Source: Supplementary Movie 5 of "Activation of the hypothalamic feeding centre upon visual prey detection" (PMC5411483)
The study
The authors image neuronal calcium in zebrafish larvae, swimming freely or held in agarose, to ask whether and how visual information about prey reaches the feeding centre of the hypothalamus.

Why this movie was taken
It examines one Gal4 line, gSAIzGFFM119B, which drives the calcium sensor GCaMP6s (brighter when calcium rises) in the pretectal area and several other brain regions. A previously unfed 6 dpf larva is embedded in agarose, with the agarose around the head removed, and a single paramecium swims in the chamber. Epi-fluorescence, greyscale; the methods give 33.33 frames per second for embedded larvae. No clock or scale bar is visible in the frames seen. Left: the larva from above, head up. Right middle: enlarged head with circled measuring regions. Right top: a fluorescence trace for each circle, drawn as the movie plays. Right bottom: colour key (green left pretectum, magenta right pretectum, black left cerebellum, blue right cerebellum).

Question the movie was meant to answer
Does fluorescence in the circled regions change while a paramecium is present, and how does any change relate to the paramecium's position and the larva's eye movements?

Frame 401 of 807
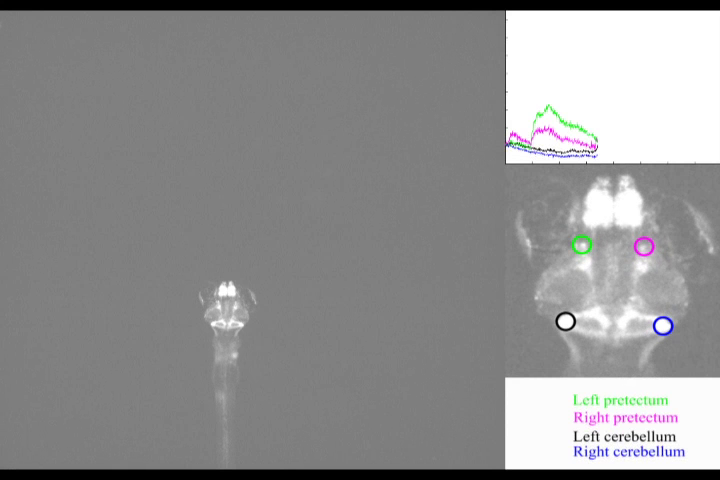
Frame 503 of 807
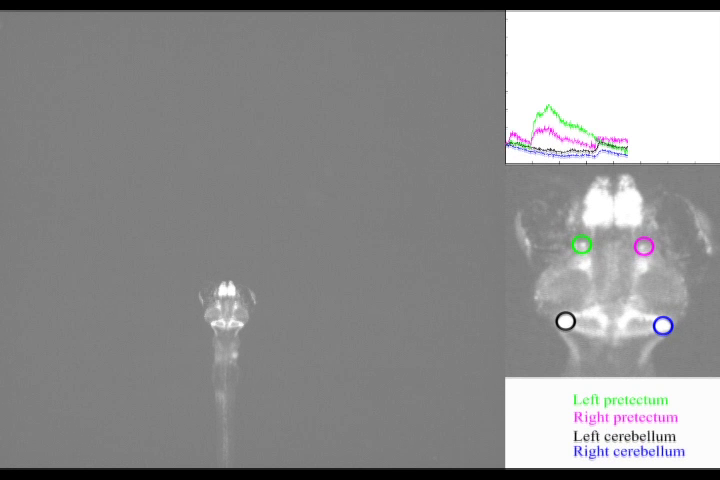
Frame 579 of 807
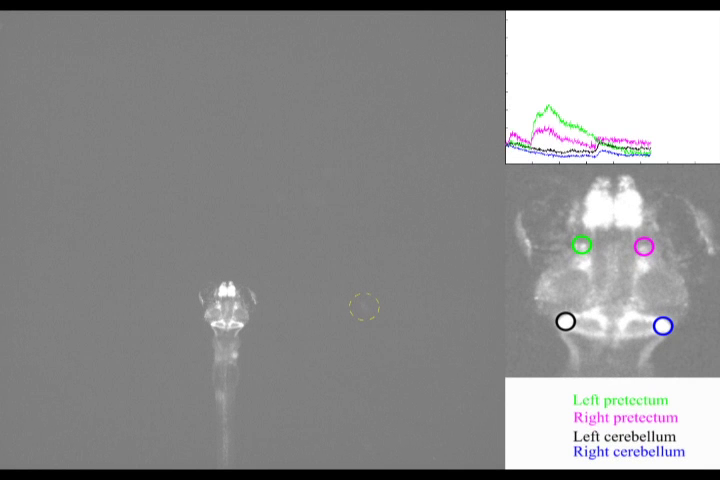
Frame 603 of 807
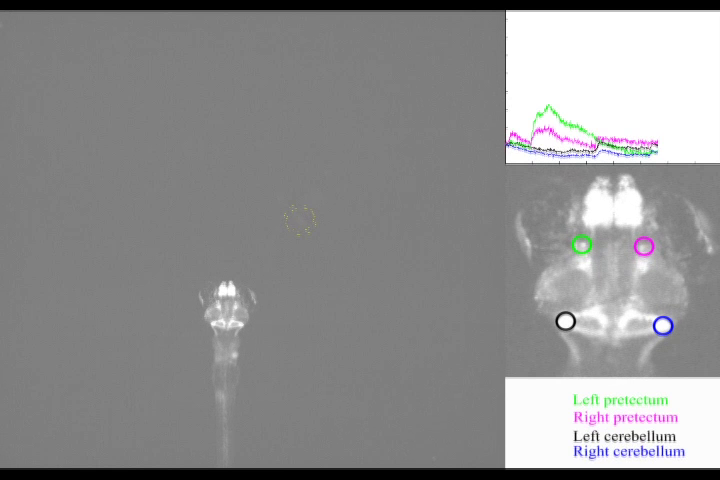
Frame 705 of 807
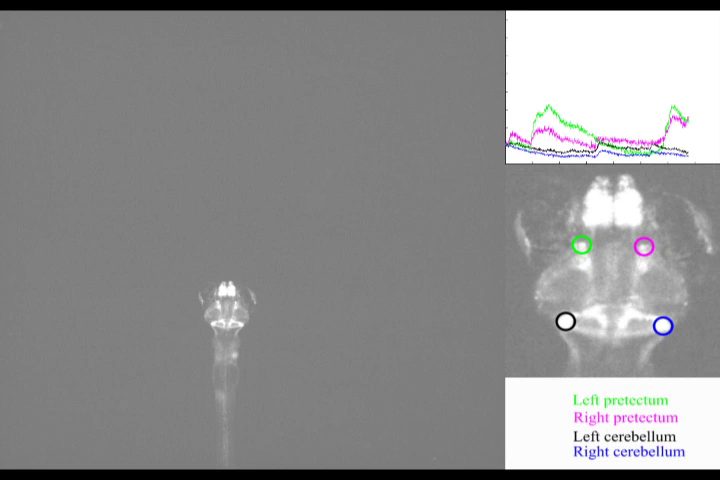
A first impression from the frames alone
Left tectum follows visible prey for about 90 frames while the left pretectum stays silent, until prey becomes frontal. Seen: the left tectal patch grows from about 529, and its front end brightens from about 599 as the ring moves forward. The left pretectal trace stays flat near the right cerebellar trace, creeps up from about 605 and climbs steeply from about 623, when prey is nearly straight ahead. Known: both areas receive crossed input from the right eye, so tectal activity shows the prey was visible. Inference: these pretectal cells are not general moving-object detectors. They may be gated by frontal position, image size or a state reached late in the approach. Prey distance, direction and gaze covary here.

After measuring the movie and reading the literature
Tectum tracks side prey before pretectum responds
In one pass by a paramecium in one tethered zebrafish larva, activity swept forward through the left visual midbrain while labelled pretectal cells on that side stayed quiet until the prey was roughly in front, but other passes show that this separation is a tendency and not a rule.

The decisive test, spots at fixed positions with size and speed varied separately, cannot be run on these files. Repetition could be tested, and the clean separation appears in 1 of 4 passes that began with lateral prey.

On that pass the observation is solid. As the paramecium entered from behind-right, a compact patch in the posterior left tectum rose at frame 531 with prey at 123 degrees. Activity then travelled forward, reaching the rostral pole when prey was about straight ahead. The left pretectal circle stayed at baseline (-0.2 against noise of 1.0 over frames 577-597) and crossed threshold at 607, with prey at 35 degrees. All 27 choices of region and threshold give a lag of 76-88 frames. The head was still, the background flat, and no eye movement was found.

Why the two areas separate is inference. Nearness or image size alone does not explain it: at matched distances the pretectum was flat on the lateral approach and climbed on the frontal retreat. A fixed delay fits poorly, because prey that entered frontally in movie 4 drove both areas within four frames. A frontal bias is the best explanation, and the paper's four-larva map peaks straight ahead. Angular speed remains an open contributor, since it peaked just before pretectal onset.

Several measurements oppose a strict rule. In this movie's first pass the right pretectum rose with prey beside or behind the larva, and the left pretectum rose only some 27 frames after prey was already frontal. In movie 4 the right pretectum began at -63 degrees, seven frames after the anterior tectum, with no posterior wave. In movie 9 a pretectal-level band brightened with prey near -70 degrees, though the display is processed and a second driver line is present. So 'not general moving-object detectors' survives as a bias only.

The paper already reports the frontal preference of these cells. Tectal mapping is established, and the nearest study I opened mapped prey position in both tectum and pretectum during paramecium viewing. What is left is a timing difference in one larva. One side point is worth keeping: the paper says other labelled areas, tectum included, showed no apparent signal at the sight of prey, yet this movie shows an orderly tectal wave and the confocal movie 6 shows tectal cells responding to a spot.

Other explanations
- Angular-speed tuning, not excluded: speed peaks at frame 599 (about 85 deg/s if a file frame is 30 ms, unverified), near the published optimum of 100 deg/s, just before pretectal onset at 607. Against it as sole cause: estimated activity still peaks at 623-641, after speed has fallen, and in the first pass the pretectum rises while prey moves almost radially. Sole cause 0.12; contributor 0.35.
- Proximity or image size alone: contradicted on this pass by matched distances. 0.05. Size combined with position remains open.
- Hunting or late-approach state: no eye movement found in 529-670, prey already receding; tail not measured. 0.08.
- Fixed delay or slow integration: movie 4 event 1 lag is 4 frames, but the 27-frame delay in movie 5's first pass leaves some history effect possible. 0.1.
- Scatter or motion: local patch, still head, flat background; movie 6 confocal shows tectal cells responding. 0.03. Anterior tectal ROI may contain pretectal scatter, so no order is claimed there.

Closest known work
Nearest: PMC7561350 (Oldfield 2020, opened passages): prey-position maps in both pretectum and tectum during paramecium viewing; rostral prefers central, caudal prefers lateral prey. Same tectal order; differs in broad labelling, AF7 pretectum with lateral preferences, 3.6 Hz.
PMC5411483 (source, opened): same pretectal frontal preference; no tectal timing.
PMC7550190 (Foerster 2020, opened passages): frontal stimuli to anterior, rear to posterior tectum.
PMC4281881 (Semmelhack 2014, opened passages): AF7/PSp prey pathway, its retinal input mostly temporal, so frontal bias there is known; a different nucleus from PSm.
PMC6783268 (Antinucci 2019, opened passages): prey and hunting-initiation pretectal cells; no azimuth comparison in passages read.
PMC3678101 (2013 review, opened passages): anterior tectum and approach. The primary Muto 2013 paper was not opened.
Left as new: only the same-larva timing difference between tectum and 119B pretectum, in one pass.

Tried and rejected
Went against the reading: right pretectum, movie 5 frames 93-117; late left pretectal onset in the first pass; movie 4 right pretectum at -63 deg with a 7-frame lag and no posterior wave; movie 9 band from about -70 deg; lateral floor in Supplementary Fig. 8. Rejected as sole causes on this pass: drift, scatter, eye movement, image size. ROI and threshold choice does not make the lag (27 of 27 combinations). Real time per file frame unverified. In movie 9 the automatic prey finder often locked onto the head, so only its plausible positions were used.

